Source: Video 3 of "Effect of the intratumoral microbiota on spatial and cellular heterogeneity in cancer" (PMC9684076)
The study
The authors map bacteria inside human oral and colorectal tumours with spatial profiling and single-cell RNA sequencing, then use co-cultures to test how one common tumour bacterium, Fusobacterium nucleatum, acts on immune and cancer cells.

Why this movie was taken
It repeats, with a mouse colorectal cancer line (CT26WT), a test made on human cells. Spheroids were kept with or without F. nucleatum (100 bacteria per cell) for 12 h, then embedded in collagen gel and filmed by live confocal microscopy. Left panel: no bacteria ("F. nucleatum-"). Right panel: with bacteria ("F. nucleatum+"). Green is Lifeact-GFP, a label for filamentous actin, expressed by the cancer cells; magenta is FM 4-64 FX membrane dye, used to label the bacteria; overlap looks white. The caption gives about 18 h (a related figure legend says 19 h); the clock reads h:min:s. Scale bar 100 µm in the whole-spheroid views; the movie also includes magnified views of both conditions.

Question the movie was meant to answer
How do the cancer cells of the spheroid behave in the surrounding gel over time, and does this differ between the two conditions?

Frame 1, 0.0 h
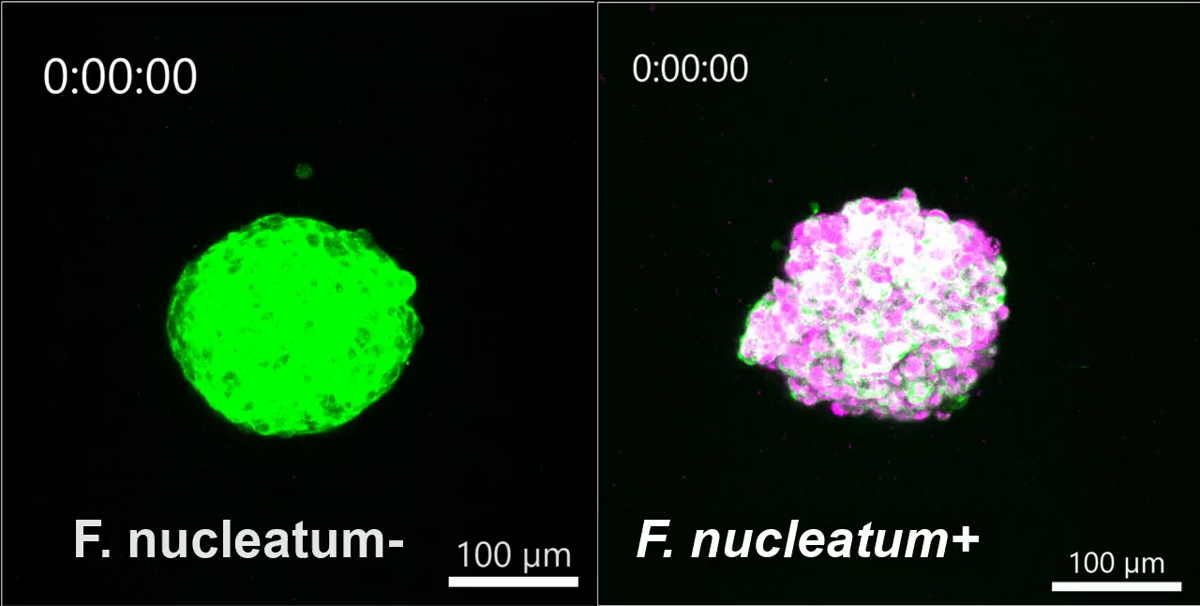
Each spheroid is a small model tumour: CT26 colorectal cancer cells held together by cell-cell adhesion and cortical actin tension, now surrounded by collagen. To leave, a cell must loosen its contacts, polymerise actin into protrusions, grip the collagen and pull itself through or remodel the fibres. Lifeact-GFP reports the filamentous actin that drives these steps. The experiment asks whether 12 h with F. nucleatum changes how cells invade. In other work its adhesin FadA binds E-cadherin, while Fap2 binds the tumour sugar Gal-GalNAc whatever the E-cadherin level [PMC12397386]. CT26 cells were found not to express E-cadherin or EpCAM [PMC4007559], so Fap2 is the likelier route here and other adhesion molecules must hold the spheroid together.

At the start, neither spheroid has visibly sent long protrusions into the gel, but their surfaces already differ. The bacteria-free cells are packed into a mostly smooth, rounded body about 195 by 175 µm, with flattened cells along its rim, as expected when cohesion and tension minimise the surface; only one rounded cell clearly bulges from it. A rounded cell lies apart, and two faint round bodies lie just off the exposed spheroid, all probably shed during embedding. The bacteria-exposed spheroid is similar in size but lumpy, with many rounded cells bulging from its edge, which suggests weaker cohesion, though spheroids also vary before treatment. FM 4-64 signal pervades it and often fills cell-sized shapes, consistent with heavy bacterial association, but dye passing into cancer-cell membranes could contribute, so it cannot be read as a bacterial count.

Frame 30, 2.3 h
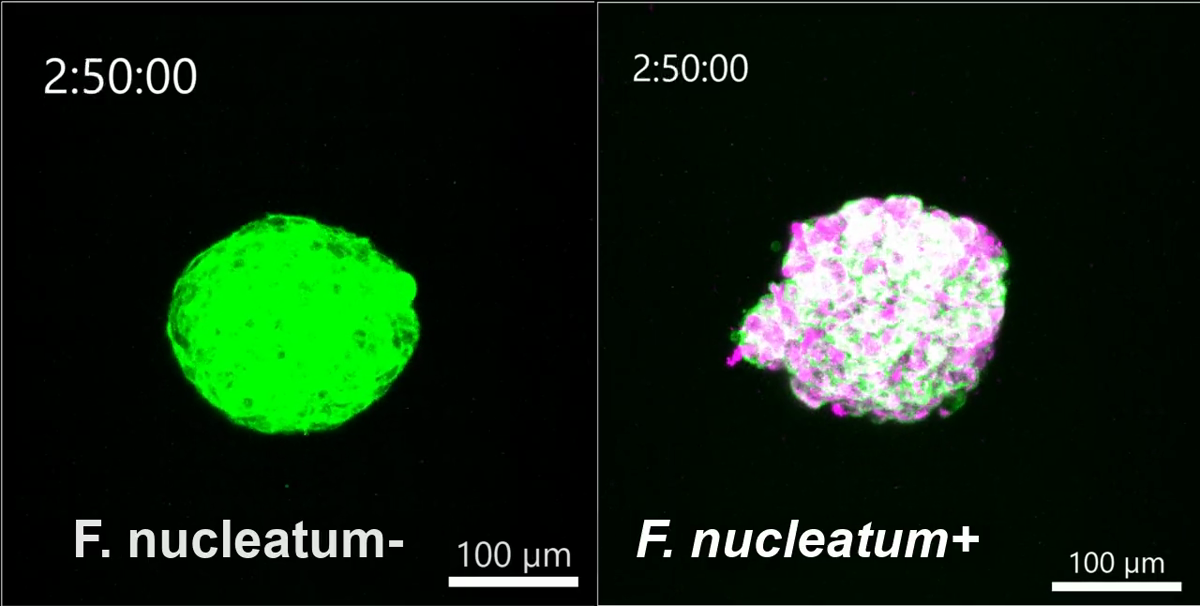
By 2 h 50 min on the clock, neither spheroid has begun sustained invasion, but the bacteria-exposed cells are rearranging. Several rounded cells on its surface, including one protruding at the top, flatten into the outline by about 1 h 20 min, and individual cells become harder to tell apart. Cells are probably spreading against neighbours and collagen, so the early lumpiness may partly reflect recent disturbance or embedding rather than lasting loss of cohesion.

The exception is the side lobe, whose tip puts out a narrow projection by 1 h 50 min. It first carries both Lifeact and FM 4-64, then mostly FM 4-64, and advances little afterward. A growing invasive protrusion should stay actin-rich, so this may instead be a retracting process, a bleb or a dying cell fragment.

The bacteria-free spheroid keeps its size and a mostly smooth rim, consistent with intact cohesion, though saturated Lifeact hides interior rearrangements. The one cell that bulged from it at the start sinks almost flush by about 2:30, then swells out again at 2:50, so a surface cell can round and flatten without leaving. The spheroid's detached cell vanished within 30 minutes, by death or drifting out of view.

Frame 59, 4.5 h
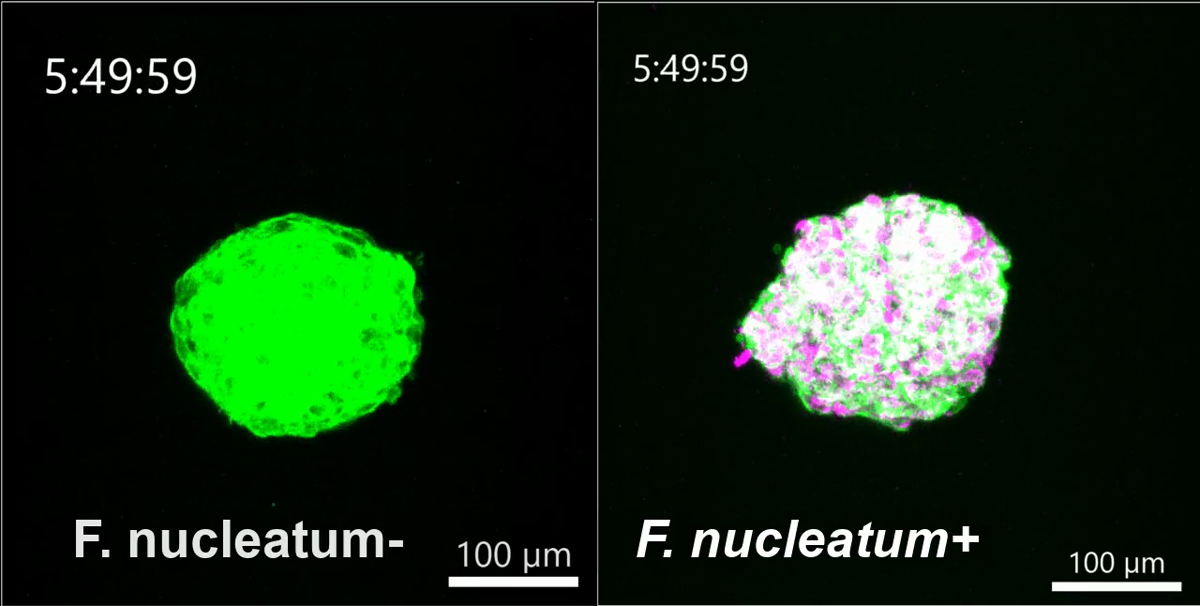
Both spheroids remain cohesive almost 6 h in, but their surface cells are active. In the bacteria-free spheroid, one rounded, Lifeact-rich cell, already bulging at 2:50, protrudes further as a near-sphere until 3:40, becomes elongated and two-lobed by about 4:00, then sinks back into the rim by 5:50. Rounding, constriction and respreading within a few hours would fit a division, but without a chromosome label a failed exit or strong blebbing remains possible. Other cells form a thin spike and small bulges that mostly retract. By 5:50 a faint, branched protrusion has emerged beside the former bulge, so actin-driven probing of the collagen goes on but has not become traction.

The bacteria-exposed cells smooth their surface without tightening: the notch beside the side lobe fills and a more continuous Lifeact-rich edge appears, while the projected area rises by about 5% since the start. Cells spreading over one another and rebuilding cortical actin would do this; shrinkage by contraction is not seen. Their Lifeact signal has climbed since the start while FM 4-64 has faded slightly and shifts from cell-sized patches toward smaller spots, perhaps through membrane internalisation, bleaching or healthy cells spreading over stained ones; bacterial movement cannot be inferred. The lobe's projection still lacks Lifeact and does not advance, further favouring debris or a dying fragment over invasion.

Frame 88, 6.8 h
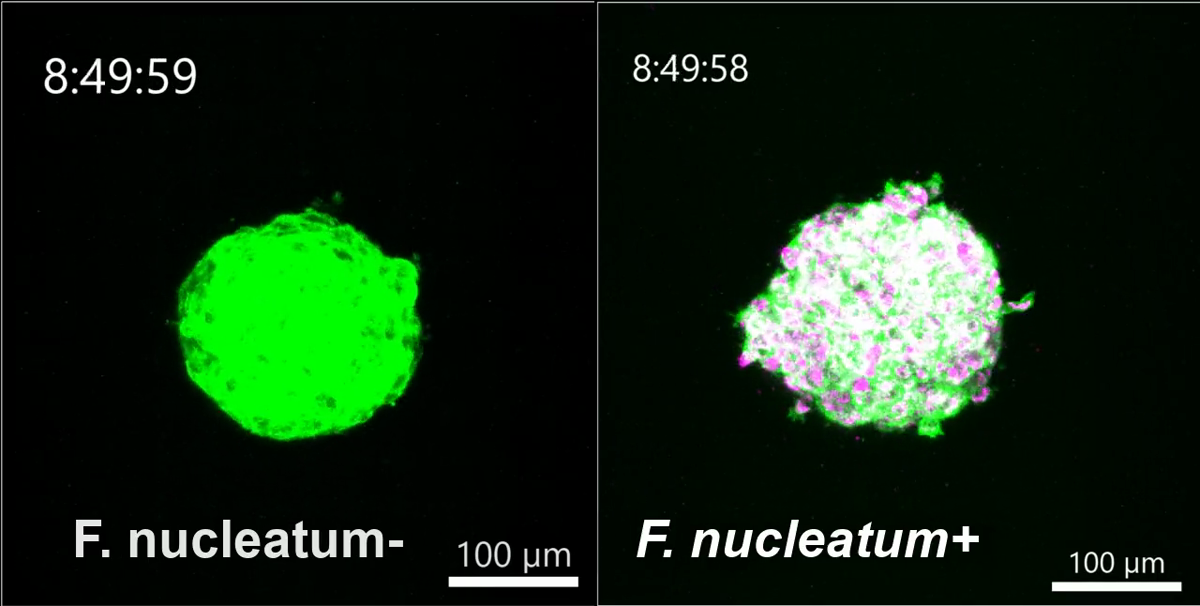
The bacteria-exposed spheroid is changing from surface smoothing to early invasion: its surface cells now build protrusions that last. From about 6:50, small Lifeact-rich tufts appear around the rim. Those at the top and bottom persist and enlarge over the next hour or more. By 8:50 the top tuft has become a small outcrop with FM 4-64-positive cells behind an actin-rich tip, so stained cells can take part. This order fits protrusions gripping collagen and pulling cell bodies outward, though adhesion and force are not visible. At one side, a rounded bulge at 8:20 gives way to a slender process or cell reaching into the gel by 8:50, probably the same cell elongating.

The bacteria-free cells also hold a protrusion. The faint, branched extension beside the former bulge stays out from about 5:50 to 8:20, nearly three hours, then shrinks to a small stub at 8:50 without any cell body following it. Lasting protrusion alone therefore does not separate the two conditions; so far the difference lies in how many sites form and whether bodies move into them. The old FM 4-64-rich projection now sits close against the exposed side lobe, having been drawn in or reached by its neighbours; it never led invasion.

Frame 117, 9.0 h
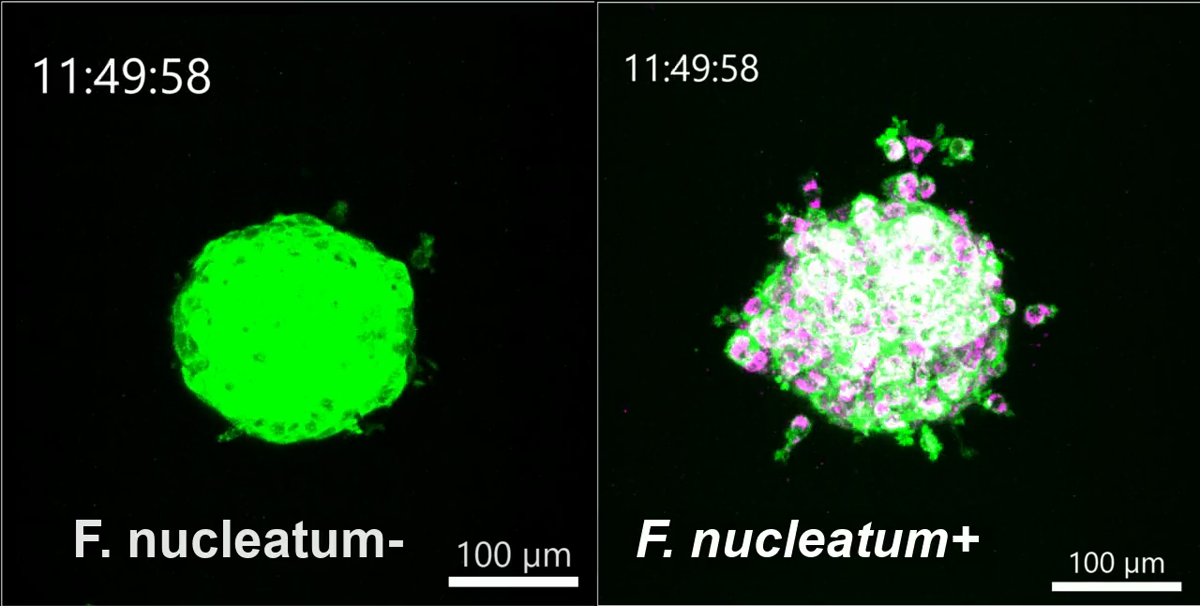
The bacteria-exposed cells now break their last contacts and invade singly or in small groups. At the top outcrop, a Lifeact-rich tip cell pulls clear by about 9:50; others follow, and by 11:50 three cells lie about 45 µm from the main mass. Their order suggests that leaders may open or align collagen for followers, though the fibres are unseen. Elsewhere, departing cells carry FM 4-64-rich bodies behind Lifeact-rich fronts facing the gel, the polarity expected when actin protrusion pulls a cell outward. FM 4-64 surrounding dark, nucleus-like centres fits internalised bacteria or stained endosomes, so stained cells migrate, but infection of each is unproven.

The slender side process retracted by 9:20; a rounded cell left there only around 11:20, so that earlier extension was not yet escape.

The bacteria-free spheroid also begins to invade, and by the same steps. At the site of its long-lived extension, the stub regrows from about 9:10, a weakly labelled cell body follows it out around 11:00, and that cell stands clear of the rim by 11:50 with a branched front. Short protrusions persist elsewhere along the rim. Its outline otherwise stays smooth, so the difference is in timing and extent, not in ability to invade.

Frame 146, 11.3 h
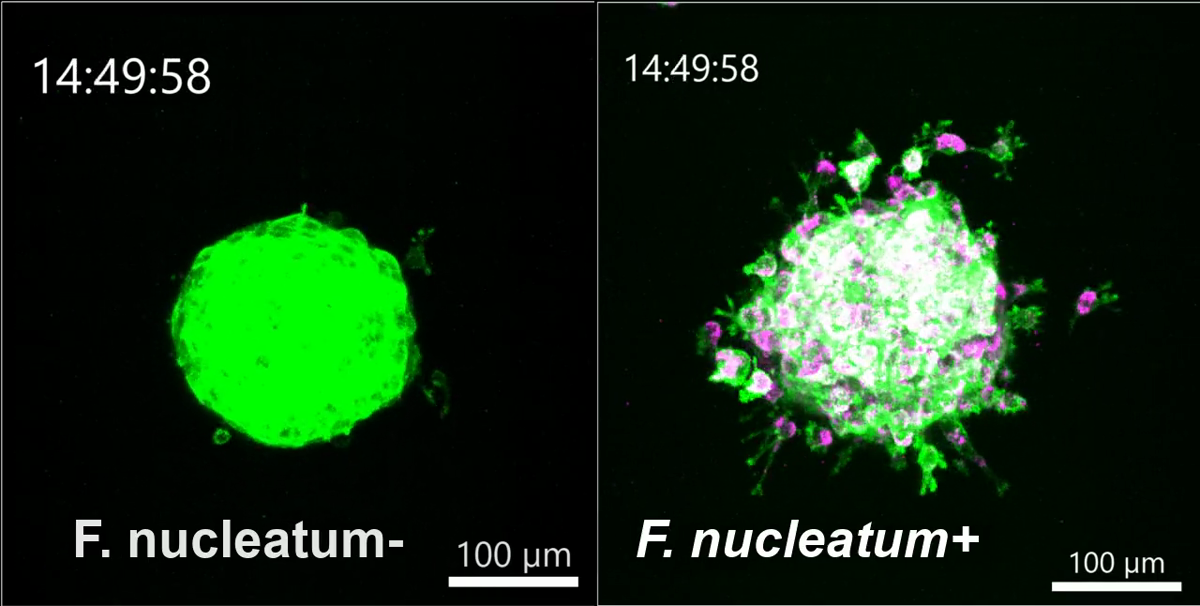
The bacteria-exposed spheroid now invades around most of its rim, mainly as single cells. Near the old top outcrop, a rounded, Lifeact-rich surface cell lifts off by about 13:50 while a thin stalk still joins it to the mass, and it bears branched protrusions by 14:50, so it probes the gel before its last tether goes. The earlier trio spreads sideways and its rounded cell drifts back, which weakens my leader-follower idea. The escaped side cell advances about 40 µm, mostly before about 13:30, then slows; Lifeact-rich branches lead its FM 4-64-rich body again by 14:50.

Below, thin processes persist for about two hours and reach roughly 50 µm, yet the best-followed cell body barely advances. Protrusion therefore outpaces body movement, probably limited by rear attachment or by squeezing the nucleus through collagen.

The bacteria-free spheroid keeps its smooth rim but now has about three shed neighbours, including a rounded cell at the lower edge that comes free by about 13:30. They extend small branches or stay round roughly 15 µm from the mass and hardly travel, so shedding there has not become sustained migration.

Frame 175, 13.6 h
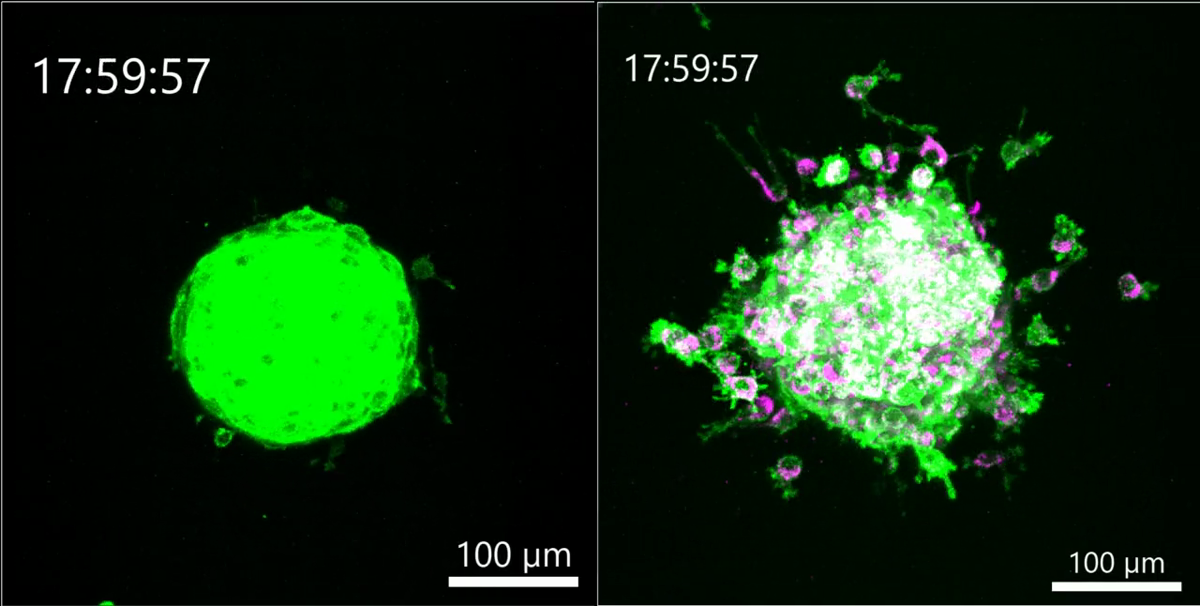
The bacteria-exposed spheroid has moved from sending out protrusions to dispersing whole cells, which now travel through the gel separately. At the top, an FM 4-64-positive cell follows its Lifeact-rich front outward, to roughly 80 µm from the mass. The earlier side escapee stretches by 16:00, advances about 35 µm overall, then becomes compact with short protrusions; this stretch-and-shorten pattern suggests the front grips collagen and the rear then contracts and releases, though force is unseen.

Long protrusions do not predict escape. Below, the cell with the longest processes partly retracts them and stays near the rim, while its short-branched neighbour breaks free by 16:30. A bright cell at the opposite side from the escapee rounds, elongates and becomes two-lobed by 16:30, then two bodies separate. This could be division, but an adjacent cell could also explain it.

The bacteria-free spheroid stays smooth; its apical spike shortens again, and its few shed cells barely move, so probing there still rarely becomes migration.

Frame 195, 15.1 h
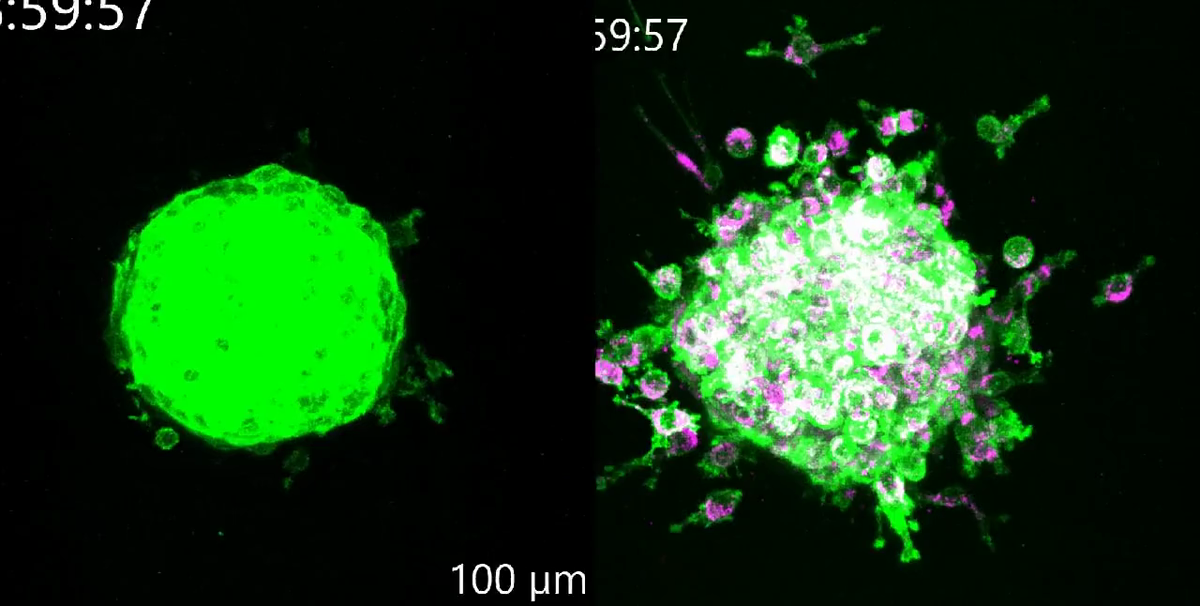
Over this hour the bacteria-exposed cells switch between two states, stretched and gripping the gel or rounded and stationary, while bacteria-free cells still mostly stay put. The clearest rounding looks like division: an FM 4-64-rich cell above the mass is curved and anchored by a long branched process at 18:10, a sphere about 23 µm wide by 18:40 with only a short Lifeact-positive strand left from that process, oval at 18:50 and two-lobed by 19:00. That order and speed fit mitosis, in which cells elsewhere dismantle adhesions but stay tethered by retraction fibres [PMC9106588], before the cortex pinches in two, though no chromosome marker confirms it. If so, a stained cell can proliferate as well as leave.

The farthest upper cell, which the rounding cell's process had reached toward, extends Lifeact-rich arms on opposite sides; pulling both ways would favour anchorage over travel. A branched side cell instead withdraws its protrusions and becomes a sphere about 22 µm wide by 19:00, perhaps before division or during a pause.

The bacteria-free rim stays cohesive: one surface cell bulges at 18:40 and flattens again within 20 minutes, and a shed cell nearby grows branches without travelling. Both spheroids look bigger only because the view magnifies.

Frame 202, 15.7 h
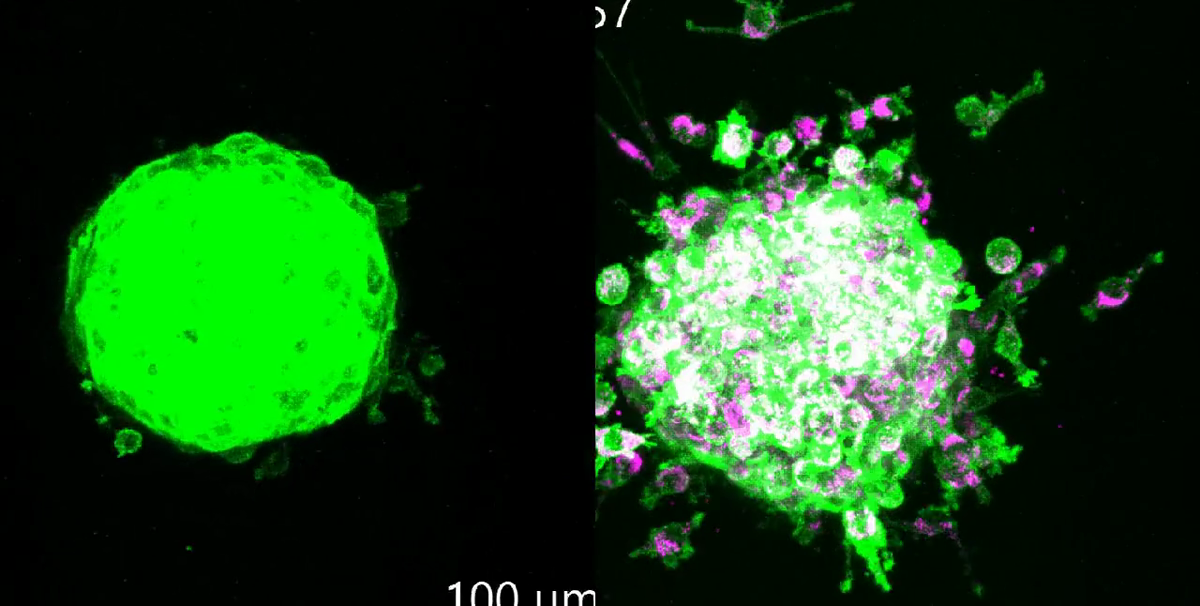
The bacteria-exposed cells carry on with their cycle of rounding, dividing and respreading. Most of this interval holds a single moment, 18:59:57, under magnification, so the real changes come in one late step; the evenly spaced steps suggest it is again ten minutes, to about 19:10, although the full clock is out of view. In that step the two lobes of the FM 4-64-rich cell above the mass move apart, and small Lifeact-rich protrusions appear beside them. Daughter cells would be expected to rebuild adhesions in this way after cytokinesis, which strengthens the division reading, still without a chromosome marker.

The farthest upper cell lengthens both opposing arms into thin, straight processes, consistent with tension between two anchors. The side escapee extends a longer front with its FM 4-64-rich region behind it. A cell on the opposite flank, however, draws in its protrusion and becomes round, while the branched cell that rounded earlier stays spherical, so it may be paused or in mitosis.

The bacteria-free spheroid keeps its smooth rim; its rounded lower cell gains only a short protrusion, which is probing rather than travel.

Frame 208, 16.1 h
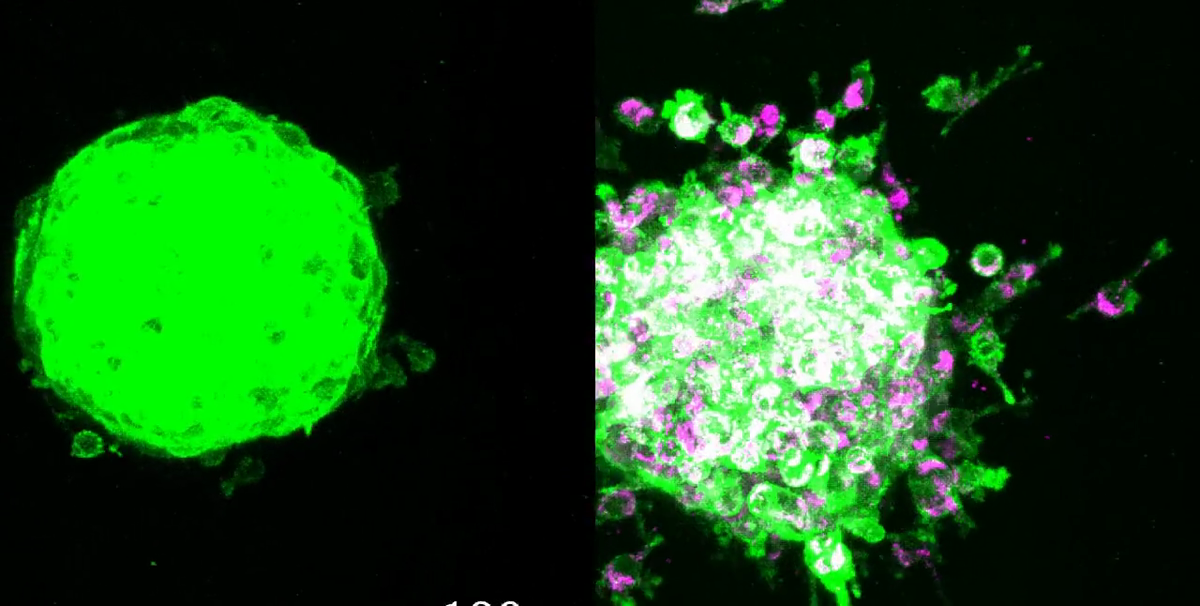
The bacteria-exposed cells keep remodelling individually while the bacteria-free spheroid holds together. Magnification continues over one held moment, and the biological changes again come in one late step, probably ten minutes, to about 19:20. In it, the two FM 4-64-rich bodies above the mass separate further, and the outer one elongates behind a Lifeact-rich tip. This would fit a daughter cell rebuilding polarity and leaving, if they came from the suspected division.

The upper flank cell changes from a rounded body with one process to an angular body with branches, probably gaining new collagen anchors. The side escapee stretches into a longer front and thin rear, with little body advance. The round cell nearby contracts from about 22 to 19 µm across, its Lifeact rim becoming thicker and brighter. Stronger cortical tension could produce this, but so could early death or a shift in focal depth; it shows no furrow, so division there is unsupported.

Around the bacteria-free spheroid, a shed cell loses its branches and one tiny spike appears on the otherwise smooth rim: probing without travel.

